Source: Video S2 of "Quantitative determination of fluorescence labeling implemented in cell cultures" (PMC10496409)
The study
The authors develop a two-dye ratiometric way to measure what fraction of a target molecule gets fluorescently labelled, and test it on the membrane receptor TrkA, carrying a short S6 tag, labelled by the enzyme Sfp in living cells.

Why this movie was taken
It is an example of single-particle tracking under one chosen labelling condition (100 nM CoA-Atto 565, 10 µM Sfp, 10 mM MgCl2, 20 min). A live SH-SY5Y neuroblastoma cell transfected with S6-TrkA is imaged by TIRF, which shows the basal membrane. Grey/white is Atto 565 fluorescence: labelled receptors, plus any dye stuck non-specifically to glass or membranes. Yellow is overlay, not fluorescence: the outline is the cell contour, and the thin lines are trajectories reconstructed with TrackMate. The area outside the outline may include non-transfected cells. Single panel, 100 frames; typical frame time in the study was 56 ms (no clock printed). Scale bar 5 µm.

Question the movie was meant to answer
Can individual labelled spots be detected and followed over time in this cell, and how do they behave?

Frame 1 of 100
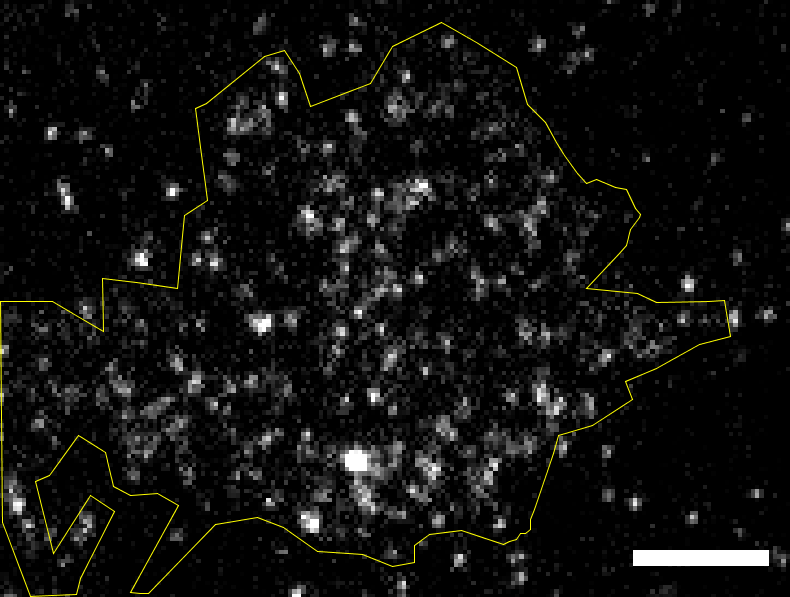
This neuroblastoma cell carries TrkA, the nerve growth factor receptor, in its plasma membrane, a tyrosine kinase that crosses the bilayer once. Sfp uses magnesium to transfer the dye-bearing arm of CoA-Atto 565 onto a serine in the S6 tag. If the tag faces outward, as the labelling design implies, mainly receptors exposed at the surface during those 20 minutes should carry dye, and unlabelled ones stay invisible. From other work, TrkA diffuses in the membrane, slows or becomes confined at times, and on binding NGF signals as dimers and is internalised. No NGF is mentioned here. The movie asks whether single receptors can be followed as they move.

The basal membrane already holds many labelled molecules: spots are denser inside the contour than on the surrounding glass and extend into its protrusions. Many are dim and smeared or overlapping, probably because receptors are crowded or move within one exposure. One spot near the cell's lower edge far outshines the rest, probably a receptor cluster, a vesicle close to the membrane or a dye aggregate. Sharp spots outside the contour show that some dye is stuck to glass or lies on neighbouring cells, so some spots inside may not be TrkA either. No trajectories exist yet, so mobility is still unknown.

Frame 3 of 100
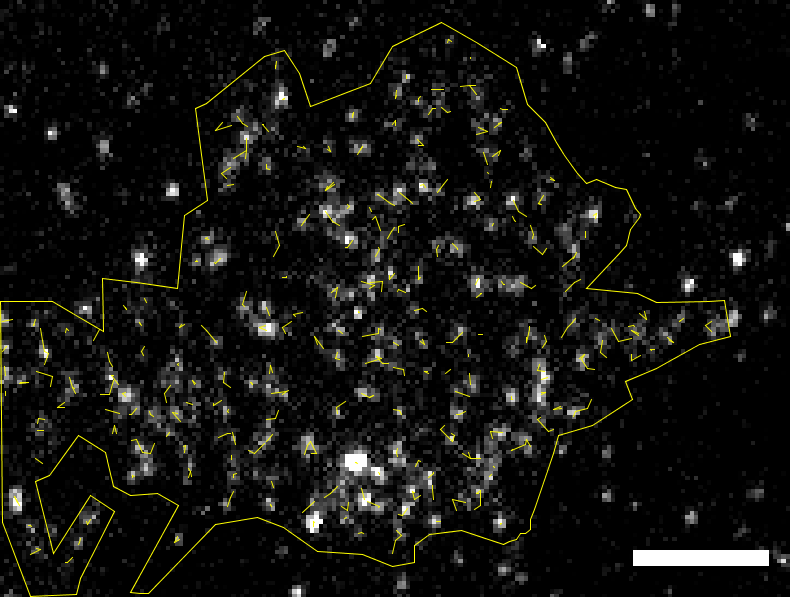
Many labelled molecules in the basal membrane are moving, as expected if TrkA diffuses freely in the lipid bilayer. Within two frame intervals, about 0.1 s at the study's typical rate, short paths appear across the cell body and into its protrusions. Many steps span roughly 0.3-0.6 µm, and successive steps often turn sharply with no shared direction, which suggests Brownian motion rather than membrane flow or motor transport. If the links are correct, such steps suggest diffusion of a few tenths of a µm²/s or more, but two steps cannot separate free from confined motion, and crowding may join different receptors into one path.

The brightest spot barely moves. That fits a large cluster, a tethered vesicle or stuck dye, and argues against a freely diffusing receptor. Several sharp spots outside the contour also stay put, as expected for dye adsorbed to glass, so mobility helps separate membrane receptors from stuck dye, although confined TrkA would also look still.

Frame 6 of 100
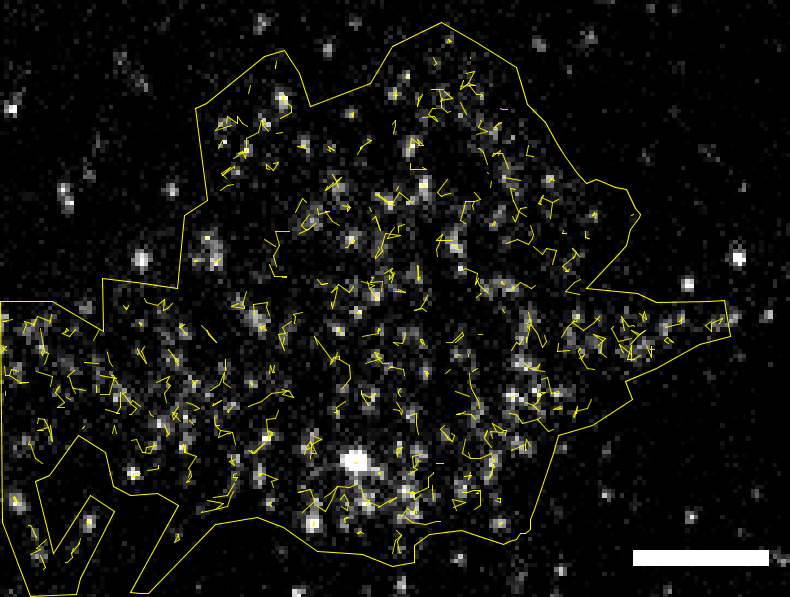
Labelled molecules keep exploring the basal membrane over the next 0.17 s or so, and they now differ in mobility. Some paths have grown into winding, spread-out tracks. One mid-cell track covers about 2 µm net, which is fast enough that a wrong link is possible. Elsewhere small, sharp spots hold their place with compact tracks, as TrkA held by the cortical skeleton or by endocytic structures would, though dye stuck beneath the cell would look the same.

Many short paths have stopped growing and fade only slowly from the overlay, so they mark lost detections, not immobile receptors; blur, crossing or bleaching could each cause the loss. Near the base of the tapered protrusion, a bright elongated patch rearranges into several spots, suggesting molecules that were briefly close together rather than one stable cluster.

The brightest spot still does not move. One sharp spot outside the cell vanishes within a frame, consistent with a single dye bleaching or detaching.

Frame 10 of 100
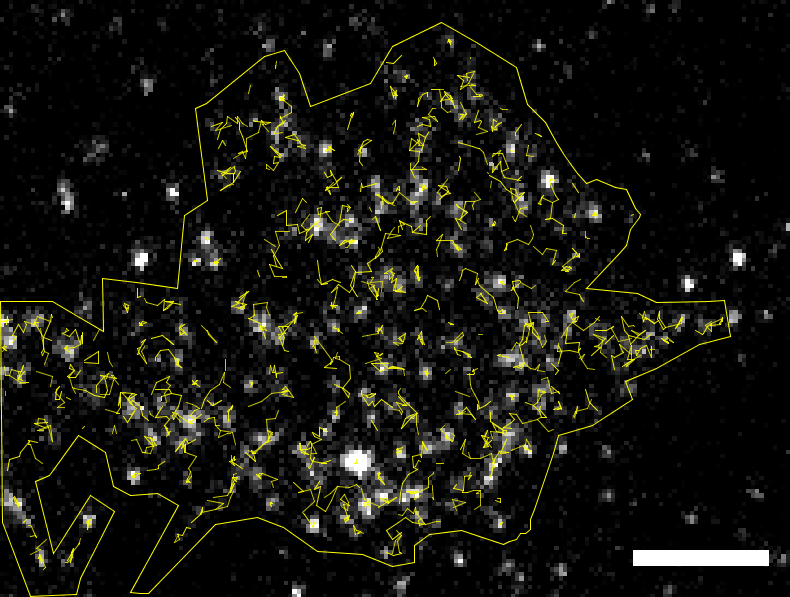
TrkA in the basal membrane continues to show mixed mobility over another roughly 0.22 s, with no sign of a coordinated shift across the cell. New tracks still turn back on themselves without a common heading, as Brownian motion would. The paths are thickening because old ones fade slowly, so this does not mean more receptors are arriving.

Near the upper right margin, two molecules hold position throughout and become brighter and sharper. This may be a pause at cortical or endocytic structures, which concentrates their light in fewer pixels, or additional molecules joining them; stuck dye remains possible. In the upper left lobe, a bright spot stays put until about frame 8, then fades as track segments extend away from it. That could be a receptor leaving brief confinement, but bleaching plus a link to a neighbour would look similar.

The brightest spot still does not move. Outside the contour, a spot that had brightened by frame 6 dims again by frame 10 while several others stay steady, consistent with dye on the glass blinking, or with one dye detaching where another remains.

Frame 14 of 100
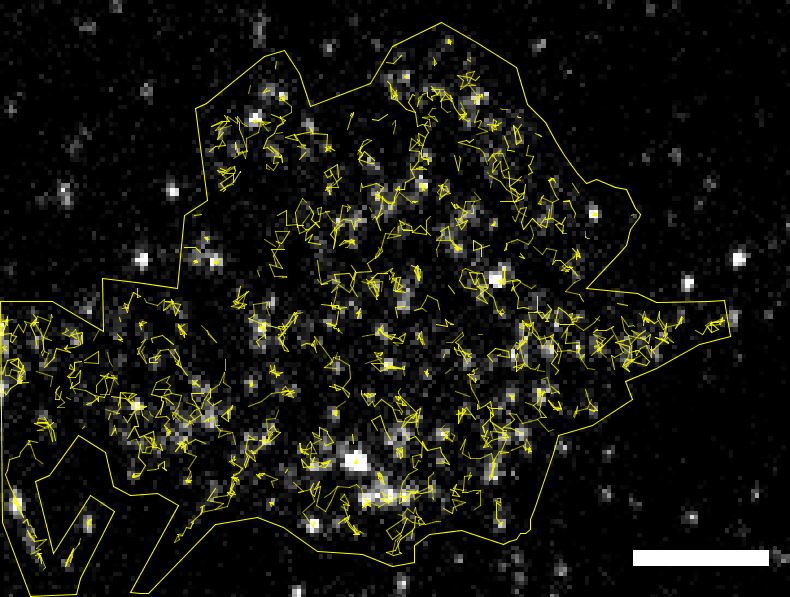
Labelled molecules in the basal membrane keep diffusing and meeting, with no common direction over another 0.22 s or so. Toward the right of mid-cell, one spot becomes elongated, as if two emitters lay side by side, then draws into a brighter, more compact spot by frame 14. Two receptors coming within the resolution limit would do this. A TrkA dimer is possible, but chance overlap in a crowded membrane looks the same, so only prolonged movement together would support binding.

Of the two stationary molecules near the upper right margin, one is lost while its neighbour stays sharp. Bleaching, escape into fast motion or departure from the TIRF field could explain the loss; the survivor remains confined or stuck. A bright spot also appears in the upper left lobe, probably a molecule slowing down or several overlapping.

The brightest spot and the sharpest spots outside the cell stay fixed, so stage drift does not explain the motion inside.

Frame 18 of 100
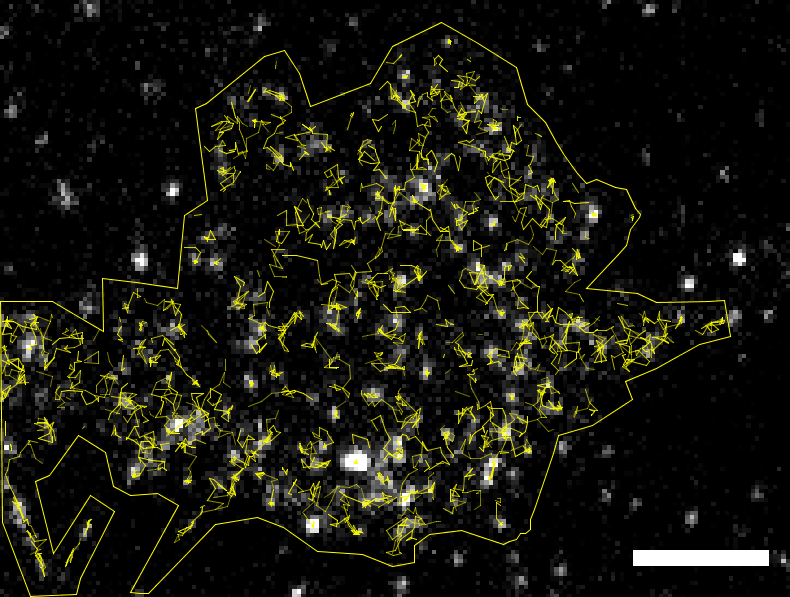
Close encounters between labelled molecules are proving brief. The compact bright spot right of mid-cell breaks up into a smeared patch by frame 15 and into separate, dimmer spots by frame 18. That argues against the stable TrkA dimer considered earlier and favours chance overlap or a very short contact. The bright spot in the upper left lobe is also lost within a frame or two, and the elongated patch below the brightest spot spreads out and dims.

By contrast, a molecule above and left of that breakup site becomes sharp and holds its place through frames 16-18, as a receptor pausing in confinement would.

In the thin processes at lower left, tracks run mostly along the long axis, probably because the narrow membrane limits sideways diffusion, not because receptors are transported. One new mid-cell track takes steps of over 1 µm per frame, implausibly fast for a transmembrane receptor, so it probably links different molecules.

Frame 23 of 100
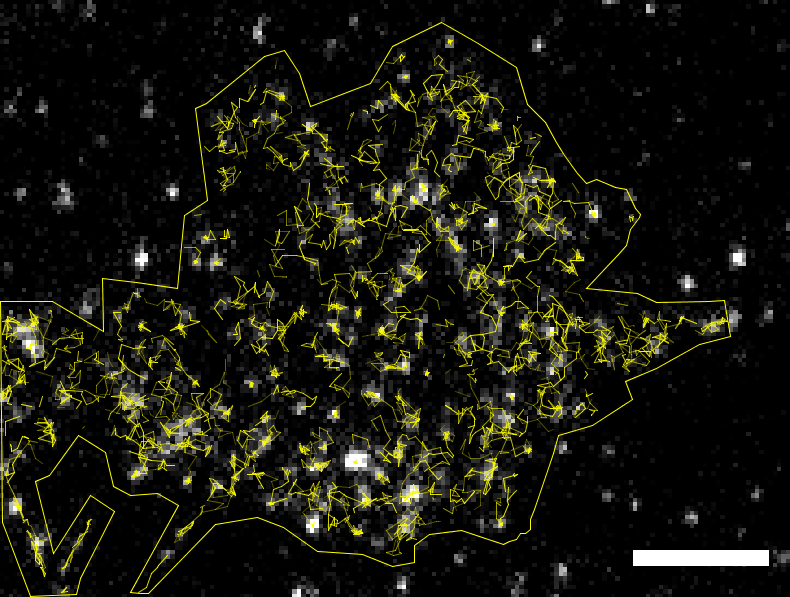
TrkA in the basal membrane keeps its mix of free diffusion and brief pausing, with no sign of a cell-wide shift over another 0.28 s or so. A sharp molecule in the right half of mid-cell holds its place across all six frames while neighbours shift around it, as cortical or endocytic confinement would make it do, though stuck dye still fits. A second still spot near the cell centre dims and is essentially lost by frame 23, probably through bleaching or escape into blurred motion.

A bright spot beside the brightest one stands out only in frame 21, again favouring chance overlap over binding. At the left edge, another brightens around frame 21 and elongates by frame 23, suggesting at least two emitters close together.

In the lower-left process nearest the cell body, a molecule appears at the very tip at frame 19 and moves about 1.4 µm along the axis toward the cell body by frame 23. Five positions in one direction could reflect transport, but diffusion in a membrane this narrow can also run one way over so few steps, so geometric restriction remains the simpler reading.

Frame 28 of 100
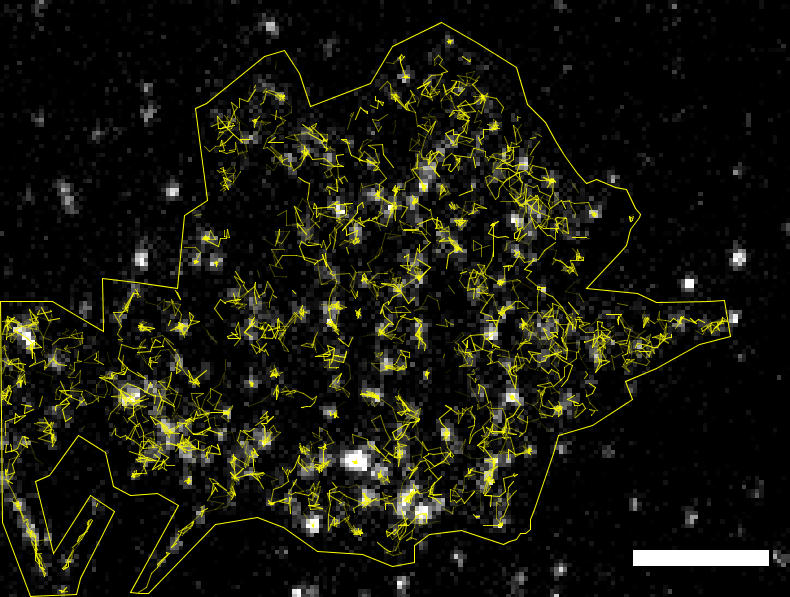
Confinement of labelled molecules looks reversible in at least one place. The sharp molecule in the right half of mid-cell, steady since before frame 23, holds its site through frame 25, weakens and broadens in frame 26, and is gone by frame 27; at frame 28 a spot lies about 1 µm away. A TrkA molecule escaping a cortical or endocytic trap would do this, but a stuck or confined dye that bleaches or goes dark beside a passing neighbour would look alike.

Lower on the same side, light keeps returning to nearly one site and is sharp and bright by frame 28. This could be one confined molecule crossed by neighbours or a site that repeatedly slows receptors. Near the lower margin, two bright emitters end up side by side, too briefly to show binding.

In the thin process nearest the cell body, the molecule that had left the tip now lingers part-way along and steps slightly back around frame 26, which fits diffusion along a narrow membrane better than directed transport. The brightest spot and the survivor near the upper right margin stay fixed, so the stage is steady.

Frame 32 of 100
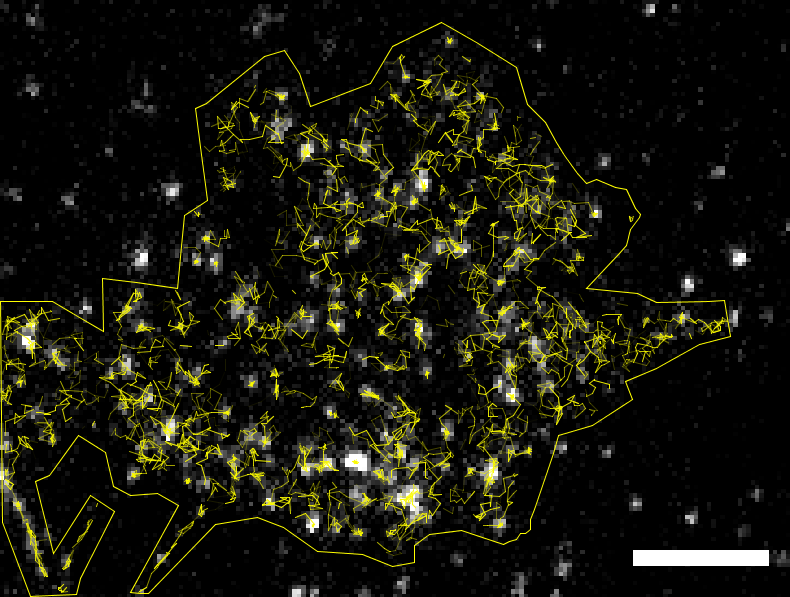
Labelled molecules in the basal membrane keep diffusing, and a few sites hold them for several frames, over another 0.22 s or so. Low in the right half of the cell, the recurring site stays occupied throughout. Its light stretches toward the cell's upper left in frame 31 and separates into two emitters roughly 0.5 µm apart by frame 32. This makes a lone confined molecule less likely than one joined by a passing neighbour, or two sharing the site.

Left of it, a compact emitter that stayed nearly in place through frame 30 dims in frame 31 and is lost by frame 32. Bleaching fits, as does release into motion fast enough to blur. Another molecule, nearer the cell centre, becomes sharper from frame 30 and holds its place, as a receptor entering confinement might.

Near the lower margin, the two bright emitters converge into one irregular patch. TrkA association is possible, but crowding explains it equally well unless they stay together.

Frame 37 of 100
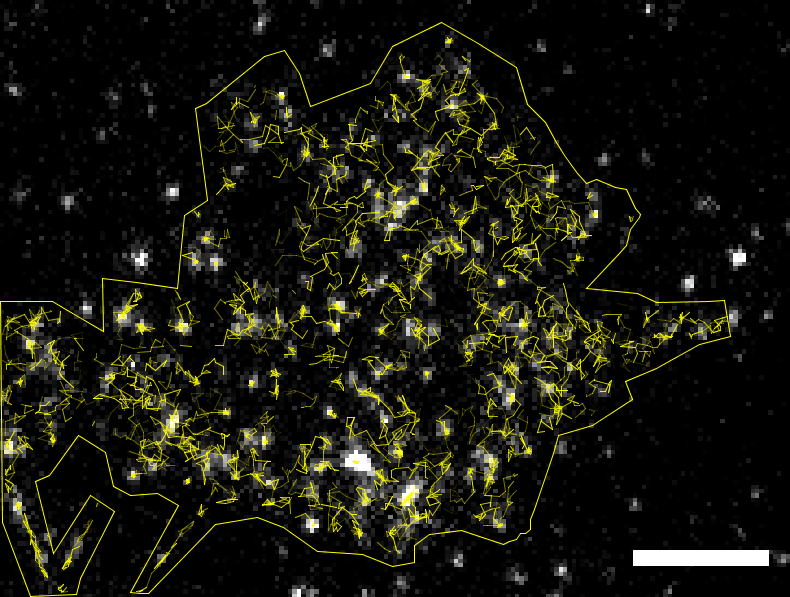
A few membrane sites keep holding labelled molecules while most receptors diffuse past, over another 0.28 s or so. Near the lower margin, the merged patch stays at one site through all six frames, but it changes shape from frame to frame and breaks into several lobes at frame 35 before drawing together again. That outlasts the earlier encounters and suggests several molecules shifting within a shared cortical or endocytic site, more than one rigid TrkA complex; the patch cannot show how many receptors it contains.

Nearer the cell centre, the molecule that sharpened at frame 30 holds its place through about frame 35, then gives way to a dimmer, broader group of emitters by frame 37. Escape from confinement fits, as does bleaching while neighbours pass. Low in the right half, the recurring site dims and broadens, then is sharper again by frames 36-37, as expected if it repeatedly slows receptors.

In the upper mid-cell, several emitters crowd into an irregular patch by frame 37, too recently to suggest binding. The brightest spot keeps its place but brightens by nearly a fifth at frames 36-37, probably because another labelled molecule overlaps or joins it.

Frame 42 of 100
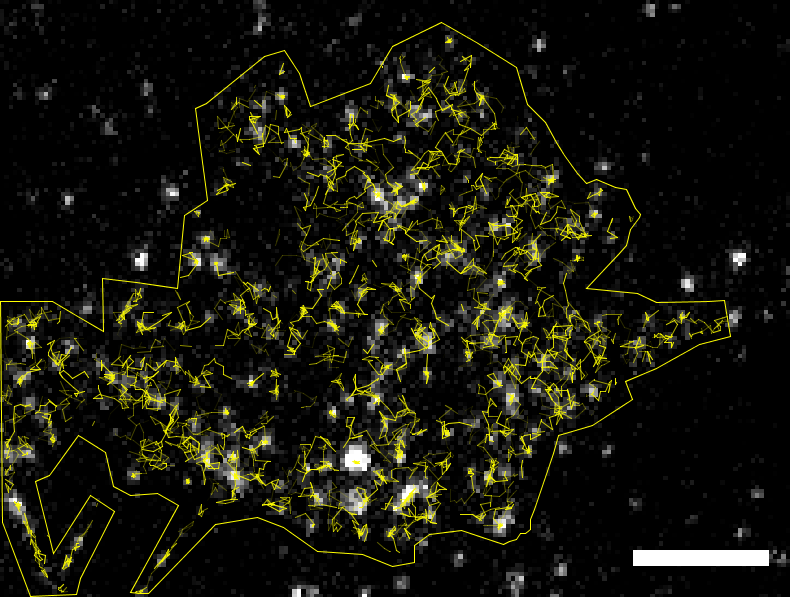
TrkA keeps meeting and parting in the basal membrane, while a few sites hold labelled molecules for longer. The merged patch near the lower margin is still in place, now for roughly 0.5 s. It dims and broadens around frame 40, then is bright and elongated again by frames 41-42. A site that molecules enter and leave, or within which they shift, would do this; a single stable TrkA dimer is less likely, though blur or dye fluctuations could contribute.

The brightest object stays put but keeps its extra light and gains a bulge on its upper side by frames 41-42, as if another labelled molecule had come to rest against it. Just below it, another emitter becomes conspicuous at frames 39-40, then spreads into a dim, round patch by frame 42, as expected if molecules paused briefly and separated. Where the lower-left processes leave the cell body, a bright spot peaks at frame 38, weakens from frame 40 and is lost by frame 42, through bleaching or escape.

Two small, sharp emitters above and to the left of the brightest spot barely move throughout, which fits confined TrkA or stuck dye. In the upper mid-cell, the crowded patch loosens into separable emitters, favouring crowding over binding.

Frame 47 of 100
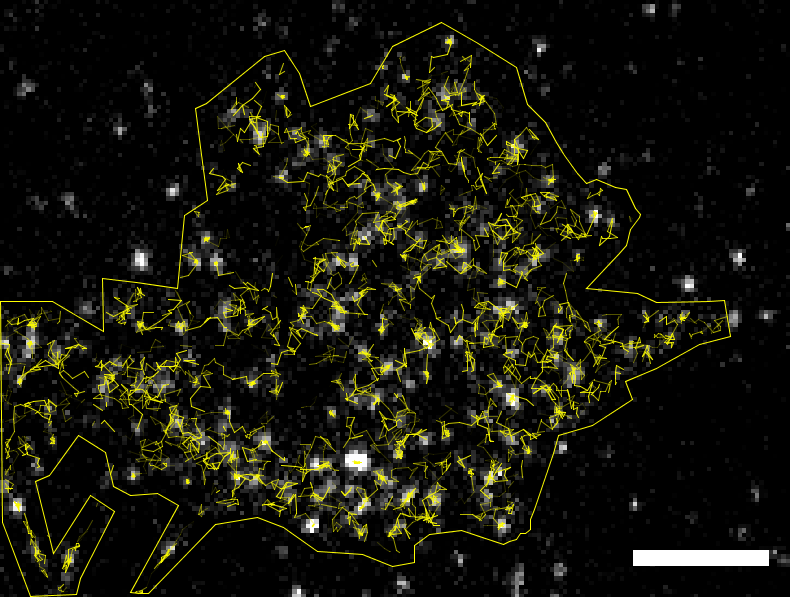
The brightest object returns to its earlier size. Its upper bulge, gained only over the previous few frames, disappears in one frame, between 43 and 44, and by frames 45-46 the object gives about the light it gave before frame 36. A second molecule that stopped against it and then left or bleached explains this better than the object itself breaking up. The object has also dimmed gradually by about a quarter since the start, which fits a group of several bleaching dyes; a cluster, tethered vesicle or dye aggregate all remain possible.

The merged patch near the lower margin finally comes apart. It is compact through frame 43, dims and changes shape over the next two, and is a loose group of weak emitters by frame 47. After roughly 0.6 s together, this favours molecules sharing a temporary site over a stable TrkA complex, though bleaching may contribute.

Left of it, nearer the margin, a sharp emitter that has held its place since the first frame dips at frame 42 and recovers by frame 43. Flicker of one fixed emitter explains this better than a new arrival, so confined TrkA and stuck dye are both open. In mid-cell, a bright spot peaks only around frame 45, as in earlier brief encounters.

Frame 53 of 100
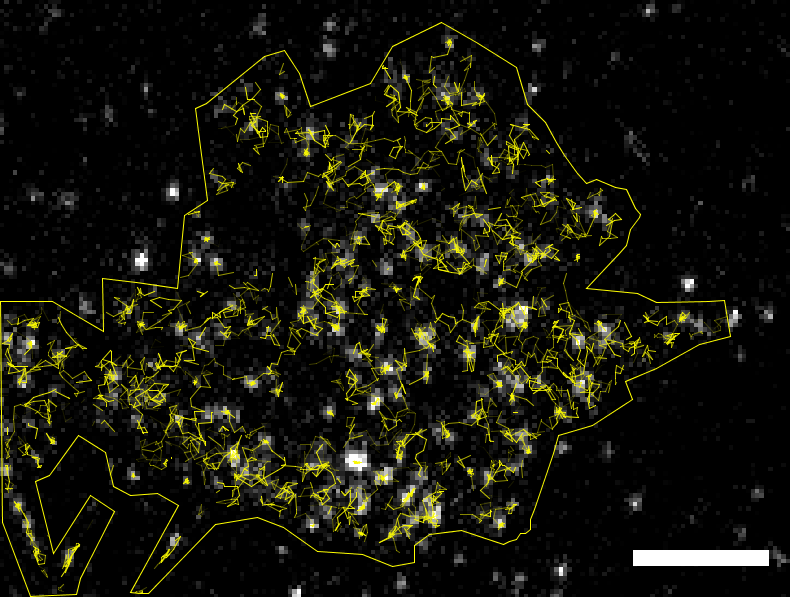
Labelled molecules keep alternating between diffusion and short stops over another 0.34 s or so, and several of these stops are shared. Right of mid-cell, one site stays occupied: its light is compact around frame 49, then broadens into a bright, irregular patch by frames 52-53, as expected if several receptors gather or cross there. Local crowding or confinement explains this as well as TrkA association does. Farther down on that side, a bright emitter largely dims within about two frames after 47, and only weak, shifting light follows, so it probably bleached or escaped.

Above the brightest spot, a molecule sharpens from about frame 49 and holds its place through frame 53, which fits entry into confinement. Another, higher in the cell, stands out only at frame 52.

The brightest spot stays fixed and compact, at about the brightness it had before its temporary bulge, so the passing-molecule reading still holds. Outside the cell to the right, one spot that had kept a constant brightness since frame 2 drops to nothing between frames 46 and 48 while others persist. So abrupt a loss is what one stuck dye bleaching or detaching would give.

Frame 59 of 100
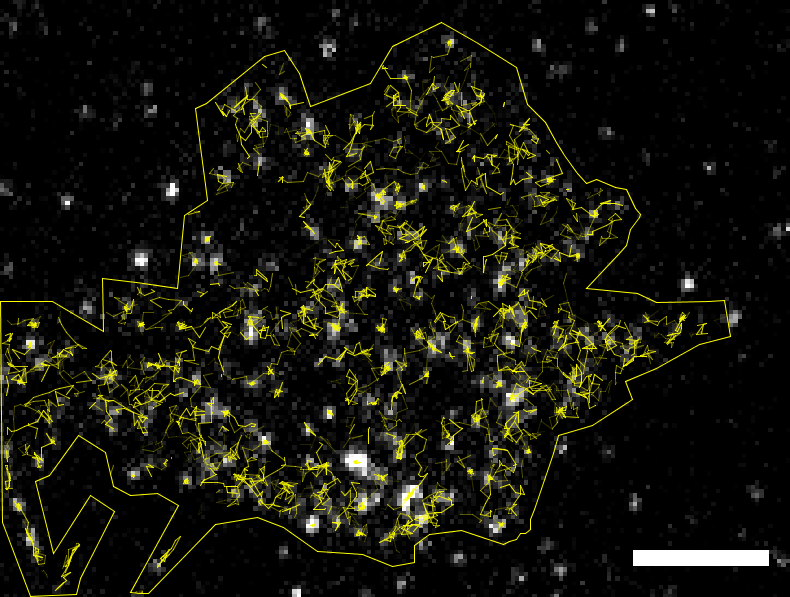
Labelled molecules keep exchanging between crowded sites and free diffusion over another 0.34 s or so. The irregular patch right of mid-cell disperses within about one frame after 53, so the gathering there was brief and crowding explains it better than stable TrkA association. Farther down on that side, light then gathers into a broad group that shifts and changes shape, leaving a compact emitter by frame 59, as expected if receptors slow and cross there.

Above the brightest spot, the molecule that sharpened near frame 49 dims at frame 55, spreads into a short row of weak spots at 56-57 and is gone from its site by frame 58, through escape or bleaching. A dimmer emitter to its left holds its place throughout, fitting longer confinement or stuck dye.

Near the lower margin, right of the brightest spot, scattered light condenses from frame 56 into a bright, elongated emitter that stays through frame 59. It lies within about 0.1 µm of the merged patch of frames 32-43, so the same place seems to gather receptors again. A lasting feature beneath the membrane, such as an endocytic or cortical structure, could do this; so could chance in a crowded area. The brightest spot and the sharpest spots on the glass remain fixed.

